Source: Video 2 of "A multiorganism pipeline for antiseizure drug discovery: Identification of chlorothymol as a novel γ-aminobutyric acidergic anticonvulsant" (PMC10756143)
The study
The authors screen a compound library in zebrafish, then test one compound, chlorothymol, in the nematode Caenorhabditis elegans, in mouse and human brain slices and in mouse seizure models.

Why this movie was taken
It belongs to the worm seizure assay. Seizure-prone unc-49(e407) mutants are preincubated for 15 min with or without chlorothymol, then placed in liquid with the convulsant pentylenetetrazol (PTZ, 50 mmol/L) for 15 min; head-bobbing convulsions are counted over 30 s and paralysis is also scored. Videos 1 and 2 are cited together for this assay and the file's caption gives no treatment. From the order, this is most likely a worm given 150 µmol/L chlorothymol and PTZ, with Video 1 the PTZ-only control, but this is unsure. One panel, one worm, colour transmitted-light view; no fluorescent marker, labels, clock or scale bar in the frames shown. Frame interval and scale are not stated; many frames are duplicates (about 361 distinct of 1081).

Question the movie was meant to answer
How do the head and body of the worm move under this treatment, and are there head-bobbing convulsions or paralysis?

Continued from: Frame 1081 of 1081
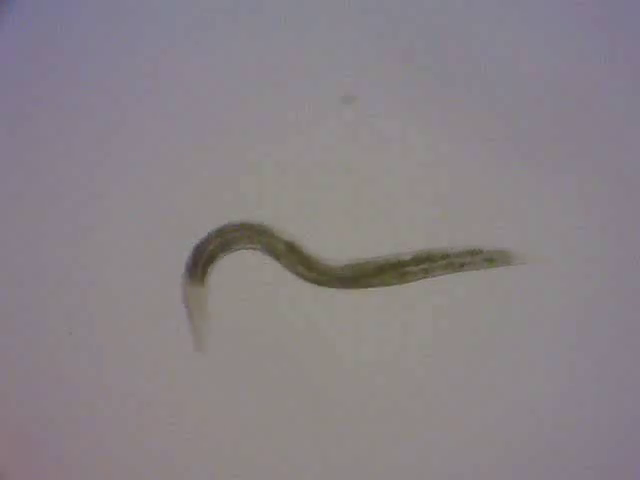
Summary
C. elegans* moves by alternating contraction of dorsal and ventral body-wall muscle. In other work, head motor neurons start each bend, cholinergic motor neurons pass it backward, and GABA acting on UNC-49 relaxes the opposite side. Assuming the stated genotype, this mutant lacks that receptor, yet it makes about ten broad head sweeps. The first two end near frames 130 and 241. The head tip then leads a reversal at frame 514, the seventh sweep forms a deep U at frame 775, and the tenth is forming a hook at frame 1081. Each bend travels at fairly even depth to midbody, then weakens and stops about three-fifths to two-thirds of the way along; the rear third stays straight and swings as one stiff piece. View shifts near frames 124, 196, 634, 885 and 935–960 are shared with a nearby particle, so they are not propulsion. Measured against that particle, the worm advances headward by only about 0.4 body length in all. At an assumed 30 frames per second, each sweep lasts about 3.3–4.3 seconds, slightly less later on.

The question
The movie answers clearly how this worm moves, but only partly what the treatment does. The worm makes slow, ordered head sweeps that continue into the body (frames 118–241, 454–577 and 775–1081). In this assay a convulsion is a repeated extension and retraction of the pharyngeal region along the body axis (PMC6200019), and none is visible; the head reverses only at the ends of its broad sweeps. The pharynx is faint, so a very small or brief bob could be missed, especially during blur. The front body is not paralysed, but the rear third never visibly bends. As PTZ-treated unc-49 mutants are known for a paralysed posterior (PMC6200019), a partial PTZ effect there cannot be excluded. The companion Video 1 looks very different: that worm holds an almost fixed posture for long stretches, passes no regular wave, and its pharynx makes repeated small retractions. This contrast fits Video 1 as the PTZ-only control and this worm as chlorothymol-protected. However, neither file states its treatment and each shows one animal, so protection needs the scored populations.

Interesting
First, the wave is deep through the front half but ends abruptly before the rear third (frames 241, 376 and 514). Residual posterior paralysis from PTZ, the mutation, or a drug effect could each stop it. I am confident of the pattern, not the cause. Curvature tracking with posterior muscle calcium imaging, across genotypes and treatments, could separate these.

Second, the worm in liquid uses a slow, S-shaped, crawling-like rhythm (frames 775 and 1081), with one full cycle in about seven seconds at 30 frames per second. That is slower than the roughly 0.5 Hz swimming reported when GABA motor neurons are silenced (PMC7986531), so lost inhibition alone may not explain it. The related compound thymol dampens worm muscle acetylcholine receptors as well as UNC-49 (PMC6901230), so one guess is that chlorothymol lowers excitation by a route this mutant still has. PTZ or contact with the dish could also slow it. I am fairly sure of the shape, less of the absolute tempo. Timed recordings with wild type, each drug alone and varied viscosity would test it.

Third, the worm slowly turns. The hindbody swings by about 50–60° within each cycle, and at matched points of the cycle its axis rotates by about 40–45° over the movie (for example frames 41 and 931). The bend just ahead of the hindbody is deeper on one side than the other on average, which could steer the worm, but flow could contribute. I am fairly sure of the turn, not of its cause. Comparing bend amplitudes on the two sides, with fixed landmarks, would test it.

